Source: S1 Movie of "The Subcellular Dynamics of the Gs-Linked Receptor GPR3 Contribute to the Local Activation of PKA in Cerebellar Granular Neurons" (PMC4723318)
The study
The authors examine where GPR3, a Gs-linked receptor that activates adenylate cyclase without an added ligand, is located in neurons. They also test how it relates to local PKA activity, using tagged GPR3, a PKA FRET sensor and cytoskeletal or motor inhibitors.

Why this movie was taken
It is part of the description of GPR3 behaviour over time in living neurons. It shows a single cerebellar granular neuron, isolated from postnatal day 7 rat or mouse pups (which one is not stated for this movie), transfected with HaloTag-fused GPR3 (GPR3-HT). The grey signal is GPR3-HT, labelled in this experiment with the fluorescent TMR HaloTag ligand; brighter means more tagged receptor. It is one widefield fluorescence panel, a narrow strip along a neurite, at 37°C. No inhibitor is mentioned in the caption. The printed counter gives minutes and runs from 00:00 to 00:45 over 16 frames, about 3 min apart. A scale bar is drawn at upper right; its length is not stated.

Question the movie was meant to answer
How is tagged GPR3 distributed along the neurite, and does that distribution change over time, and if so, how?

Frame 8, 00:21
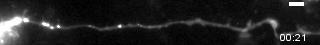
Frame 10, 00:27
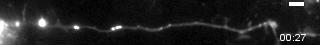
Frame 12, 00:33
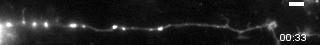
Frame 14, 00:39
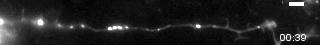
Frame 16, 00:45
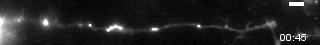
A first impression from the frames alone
GPR3-HT carriers settle at roughly evenly spaced stations along the neurite. Seen: at 00:33 most bright puncta sit in close pairs, well under one scale bar apart. The pair midpoints recur about every two and a half to three bars. From 00:36 to 00:45 members merge, spread or change, yet groups remain near the same places: beside the soma, at two intermediate sites, at a fourth site farther out and at the leader. The notes describe pause sites but not this near-regular spacing. Inference: carriers may stop at a repeated feature such as microtubule overlaps, mitochondria or presynaptic-like sites, or each batch may be released after a similar delay. If GPR3 signals from these stops, cAMP sources could be spaced along the neurite. Five or so groups in one neurite could look regular by chance.

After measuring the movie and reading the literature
Receptor carriers bunch along a neurite, spacing unproven
In the one neuron filmed, bright packages of the receptor GPR3 stay bunched near a few spots along the cell's thin extension for several minutes, but the even spacing of those spots cannot be told apart from chance.

This movie shows one neurite of one cerebellar granule neuron, in which bright carriers of tagged GPR3 move out from the cell-body side. The first reader proposed that late in the movie the carriers settle at evenly spaced stations. The tests needed for the spacing were run as far as one neurite allows, and they mostly do not support it.

What is seen is bunching. At 00:33 the puncta form four groups with midpoints 2.5 to 2.8 scale bars apart. From then to the end, 28 of 36 puncta have a punctum within a third of a bar in the next frame. This beats a null that keeps each frame's spacing but rotates it in three of four steps; the last step does not (p 0.19). The site near 7.5 bars is the clearest: it was occupied at 00:21 to 00:27, almost empty at 00:30, then filled by a saturated mass. The leader stopped near 13 bars from 00:39. The sites are loose: the second pair drifts outward by about half a bar, and signal there fades. Clean pairing is limited to one frame, and an onset of lingering at 00:33 is not shown.

Even spacing is unproven. Five sites picked by eye are strikingly even (CV 0.05), but they were chosen after seeing the data. With automatic grouping and equal freedom for the null, p is 0.02-0.08 at 00:33 and 0.06-0.46 later. Earlier frames, held out from the choice, put 9 of 16 puncta on the sites, and 21% of shifted copies do as well. Autocorrelation gives p 0.31. Clipped brightness hides how many carriers each group holds, and about four gaps in one neurite is a very small sample.

The simplest account is ordinary stop-and-go transport with local bunching. Microtubule ends or presynaptic sites stop other cargo, but nothing is labelled here, so the cause is untested. Signalling from the groups was not measured; Fig 2E shows GPR3 raising PKA at the plasma membrane and not at four internal organelles, which does not favour moving cAMP stations.

The source paper reports two-way movement and an immobile quarter in controls, with no grouping or spacing in the passages read. By eye, its Fig 4A control strip is the first eight frames of this movie, ending before the groups form. Its stated 10 and 20 minute intervals disagree with the movie's 3 minute counter. All main and supplementary figures were opened. Several neurites imaged each second with labelled microtubule ends, mitochondria and presynaptic markers would decide the question.

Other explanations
1) Repeated stopping sites set by a track or neurite feature (microtubule ends, mitochondria, presynaptic-like spots): about 10%. For: 7.5-bar site reused; leader halts near 7.8 and 13.0. Against: held-out frames do not prefer the sites beyond shifted copies; second pair drifts; no marker. The leader was at 10.45 in frame 12 (147, 160, 189 px in frames 11-13), slowed but not held, so this is neutral.
2) Batches leaving the soma side at similar intervals: about 4%. Against: the groups mostly stay instead of advancing in step. Not testable without identity.
3) Crowding with a minimum distance making groups look even: about 5%. A 2-bar minimum raises the p of the hand-picked gaps to 0.01.
4) Clipping, blur and threshold merging evening out group centres: contributes to any of these; alone about 3%.

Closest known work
Nearest: PMC4723318 (source, opened in passages, all figures viewed): same cells, tag and puncta, and an immobile fraction. Left as new: only that puncta bunch near a few sites late in this movie; even spacing is not established.
PMC7873188 (opened in passages): synaptic vesicle precursors in C. elegans axons pause mostly at microtubule tips. Same: pausing at track features. Differs: cargo, organism; no regular spacing in passages read.
PMC7360120 (opened in passages): mobile Rab6 cargo captured at presynaptic sites by ELKS1, about one stationary punctum per 10 um of axon. Differs: synapse markers, a mean density and not a rhythm.
PMC3512030 (opened in passages): mobile vesicle clusters in nascent boutons over tens of minutes; GABAergic axons.
PMC10645962 (opened in passages): cargo jams and cargos moving in tandem; no GPR3.
Ten title/abstract searches returned no report of evenly spaced GPR3 carriers.

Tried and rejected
Held-out test of the five sites on frames 8-11: 9 of 16 on site, 21% of comb shifts as good. Autocorrelation p 0.31. Phase clustering over free periods: p 0.13, 0.15, 0.30, 0.03 for frames 13-16. Persistence specific to the late window: not shown, since earlier steps also beat plain random placement in 2 of 3 though not the rotation null. Pairing as a general rule: 1 of 5 late frames. Landmark drift by cross-correlation was inconsistent (-10 to +10 px) and not used; neurite drift is thus not corrected. Duplicate frames: none.
Cannot be run here: other neurites, one-second imaging, organelle or microtubule markers, cAMP or PKA readout at the groups.

